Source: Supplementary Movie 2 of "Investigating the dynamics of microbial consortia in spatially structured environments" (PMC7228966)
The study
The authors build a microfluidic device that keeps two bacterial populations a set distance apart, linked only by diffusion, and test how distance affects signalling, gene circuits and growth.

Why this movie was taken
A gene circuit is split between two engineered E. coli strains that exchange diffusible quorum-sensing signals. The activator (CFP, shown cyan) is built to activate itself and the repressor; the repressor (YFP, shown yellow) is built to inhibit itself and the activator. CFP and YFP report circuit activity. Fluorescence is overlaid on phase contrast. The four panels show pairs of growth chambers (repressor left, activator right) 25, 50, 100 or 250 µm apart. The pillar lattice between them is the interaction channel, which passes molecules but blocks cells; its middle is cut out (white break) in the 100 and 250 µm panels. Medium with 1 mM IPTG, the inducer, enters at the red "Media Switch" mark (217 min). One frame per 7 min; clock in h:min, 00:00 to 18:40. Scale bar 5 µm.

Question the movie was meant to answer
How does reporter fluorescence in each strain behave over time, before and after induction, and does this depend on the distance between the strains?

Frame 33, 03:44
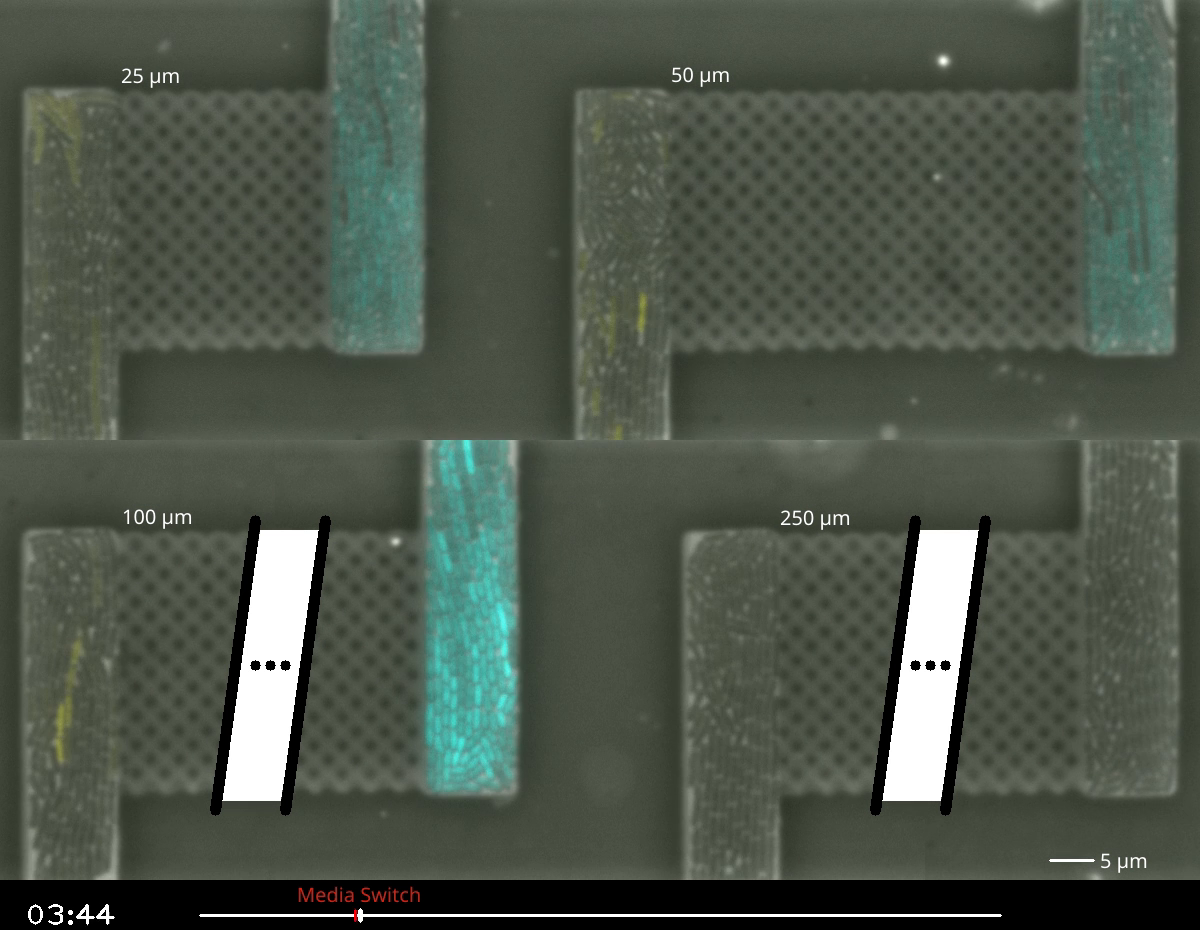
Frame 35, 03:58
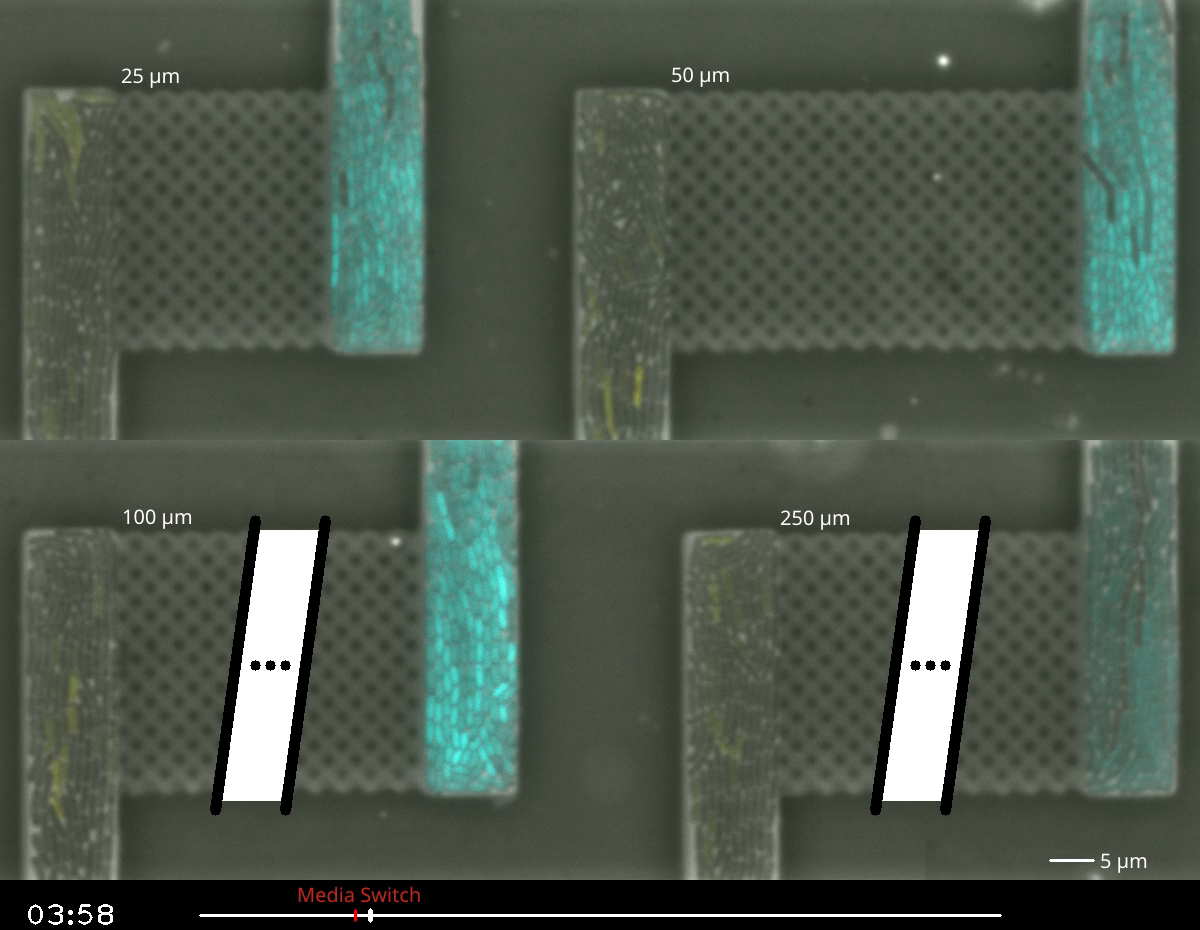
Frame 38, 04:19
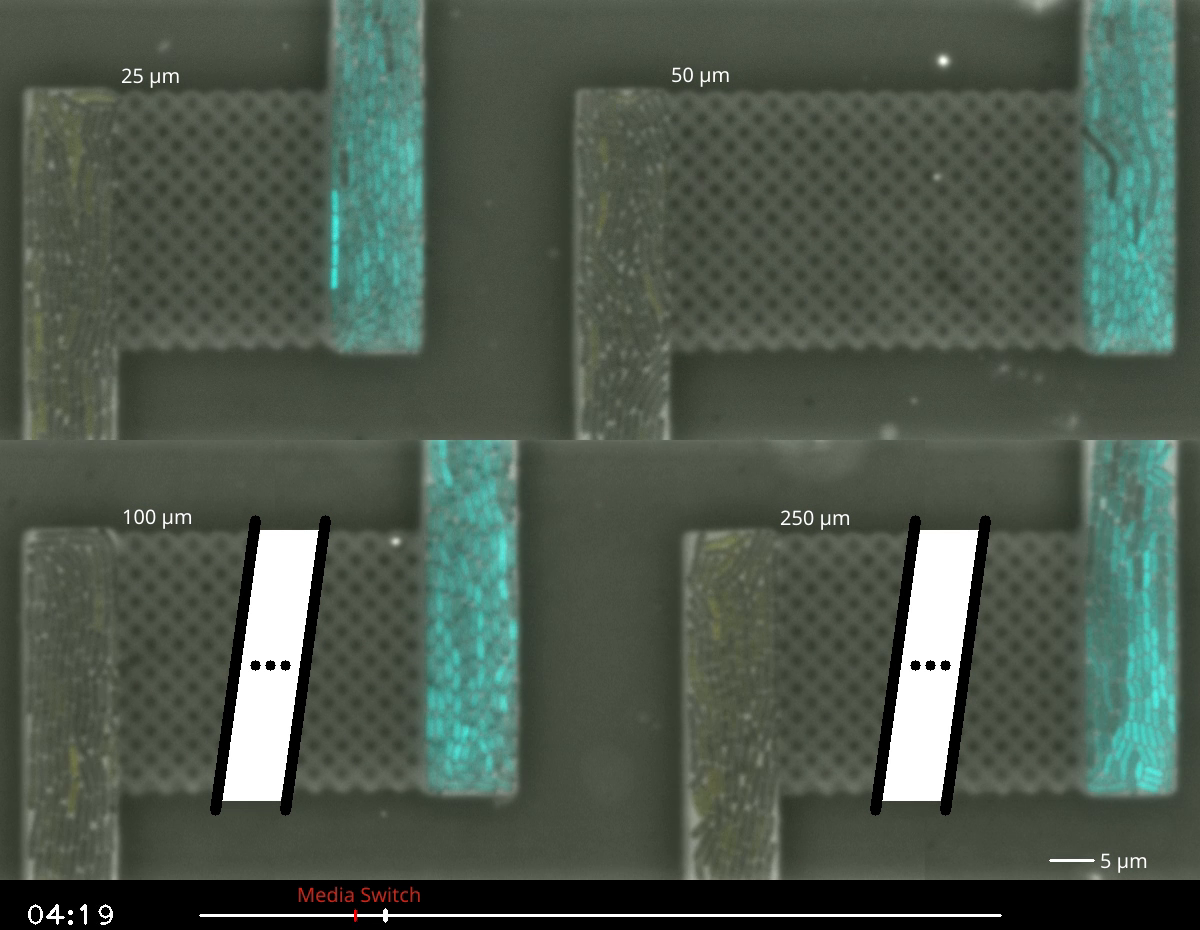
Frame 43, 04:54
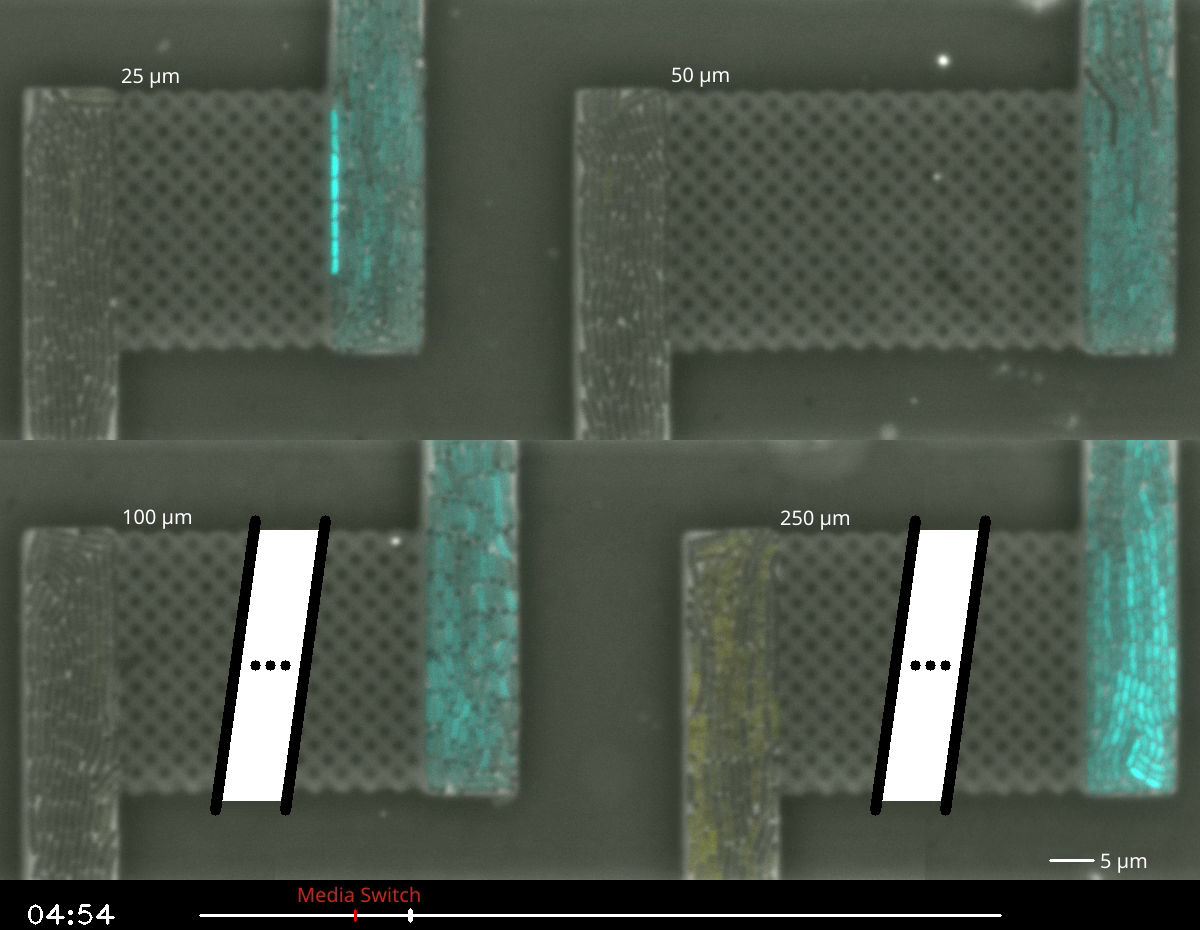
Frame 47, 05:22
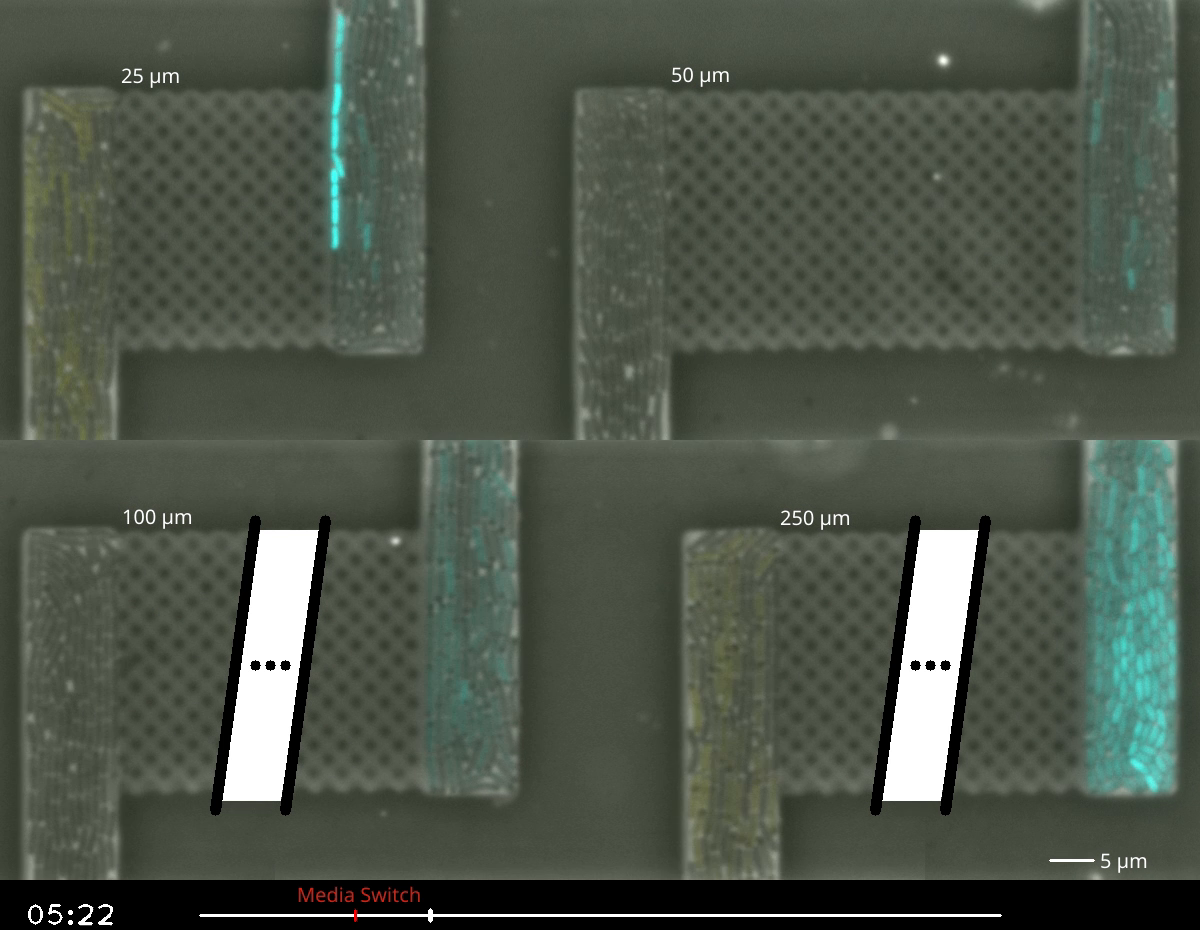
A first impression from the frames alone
Repressors in two separate chamber pairs pulse one-for-one and stay nearly in phase for 15 hours. The YFP onsets can be paired. At 25 µm they come near 03:44, 05:15, 08:10, 10:09, 11:54, 14:07, 16:34 and 18:33. At 50 µm they come near 03:44, 05:43-06:11, 08:24, 09:55, 12:15, 14:21, 16:34 and 18:33-18:40. Each pair has eight pulses, and after the second the offsets are about 20 min or less, changing sign and shrinking to about one frame late on. Cycle length within a pair varies between about 1.7 and 3 h, so two independent noisy oscillators started together by IPTG should have drifted apart. Their activators do not keep the same order, and the 100 and 250 µm pairs mostly do not follow, although 100 µm repressors rise strongly at 16:34 and 250 µm ones relight at 18:33-18:40. A shared cue is possible: signal carried by the medium, small temperature or flow changes, or direct coupling. The background treats the pairs as isolated. Chance with a common start and similar periods is not excluded.

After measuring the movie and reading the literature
Neighbouring "unlinked" bacterial oscillators tend to pulse together
In one experiment, engineered bacterial colonies in neighbouring chamber pairs with no channel between them tended to pulse together: 45 of 58 pulses fell within 20 minutes of the neighbour's, against 32% for chambers elsewhere on the device, and the cause is untested.

Each repressor colony in this device talks to its activator through a pillar-filled channel, and each such pair is treated as a separate experiment. The first reader noticed that the 25 and 50 µm repressors pulse together. They do: eight rises each, 7 of 8 within 20 min of each other, with intervals from 89 to 163 min. Imaging faults do not explain this. But one couple of traces proves little; two similar clocks started together would do it by chance often enough (p 0.08-0.36).

The paper's Supplementary Fig. 8 gives ten replicates. The movie's upper panels match row 1 and its lower panels row 4, so rows are probably physical blocks. I read peak times by eye, unblinded. After 400 min, 45 of 58 peaks in 25 µm repressors fall within 20 min of a peak in the same-row 50 µm chamber, against 32% for other rows. No row permutation in 20,000 was as extreme. All ten rows correlate positively, but the true partner is the best match in only 5 of 10, 7 of 58 peaks miss by 45 min or more, and two rows have drifted apart by the end. Offsets do not shrink over time. Nothing comparable links 50 with 100 µm, 25 with 100 µm, or consecutive rows.

Is this coupling, or only a shared start? With early phase accounted for, a same-row excess remains (0.33, p=0.001; worst leave-one-out 0.005). With the strictest early and late windows it weakens to p=0.047, and to 0.11 without rows 1 and 4. Of couples that began in phase, 5 of 7 in the same row stayed so, against 4 of 18 in different rows. Only row 6 clearly came into step from a poor start. Leaked quorum-sensing signal is my favoured cause, at about even odds. A shared start and a cue local to one block remain open. Equal spacing between 50 and 100 µm pairs without locking argues against simple leakage through the wall, though 100 µm repressors oscillate weakly.

The paper says unpaired chambers were not synchronized, and its statistics for this experiment contain no test between pairs. For neighbouring 25 and 50 µm pairs its own traces disagree. Long-distance coupling of synthetic clocks is known; what is new is narrow: these supposedly separate pairs are not independent. One experiment, one device. The deciding tests are the source data, read blind, and a run with one neighbour empty, non-signalling or started late.

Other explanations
1. Shared start with similar periods. For: matched first pulses in 7 of 10 rows, early-late similarity r=0.37, movie couple compatible with chance, weakening of the adjusted test in late windows. Against: adjusted excess p=0.001 in the main window; 4 of 18 other-row couples with matched early phase stay matched against 5 of 7 same-row. Likelihood 0.28.
2. A cue local to a block or field (flow, crowding, shared exposure). For: 25 and 50 µm share a field. Against: 100 µm in the same row does not follow, though it oscillates weakly and may be in another field. Not excluded. Likelihood 0.17.
3. Device-wide cue. Against: other-row r=-0.04 and no significant pooled rhythm. Likelihood 0.03.
4. Imaging artefact. Against: individual-cell patterns differ between panels, background is flat, and the replicate traces are the authors' own. Likelihood 0.03.
5. Unblinded reading bias. Against: row 1 agrees with pixels; jitter test survives. Only row 1 of 10 was checked against pixels at 25 and 50 µm. Likelihood 0.04.

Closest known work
PMC7228966 (source, opened): same data, states the opposite for unpaired chambers. PMC8242030 (opened in passages): nearest result; spatially isolated yeast communities in separate traps synchronize under an imposed chemical rhythm without coupling, and it notes that bacterial inter-population synchrony had relied on strong long-distance coupling. Same: separate colonies in step, long-distance coupling already known. Different: imposed rhythm there, none known here. PMC10183009 (opened): describes Lux quorum sensing as coupling a synthetic clock at population level; within a population. PMC9039089 (abstract only). Recalled, not found by search and untested: Danino 2010, Prindle 2012, Kim 2019. New: only that neighbouring 25/50 µm pairs treated as isolated replicates in this device are not independent in phase.

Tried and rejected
Single-movie surrogates: not significant. Device-wide rhythm: not significant. Consecutive rows, 50/100 µm and 25/100 µm: none; 250 µm repressors were not tested, having too few peaks. Shrinking offsets: not seen across replicates. Leader: none, best lag 0 to +10 min. 100 and 250 µm panels joining at 16:34 and 18:33: those panels match row 4, another block. Convergence of rows 7 and 8: withdrawn. Activators across replicates: not measured.

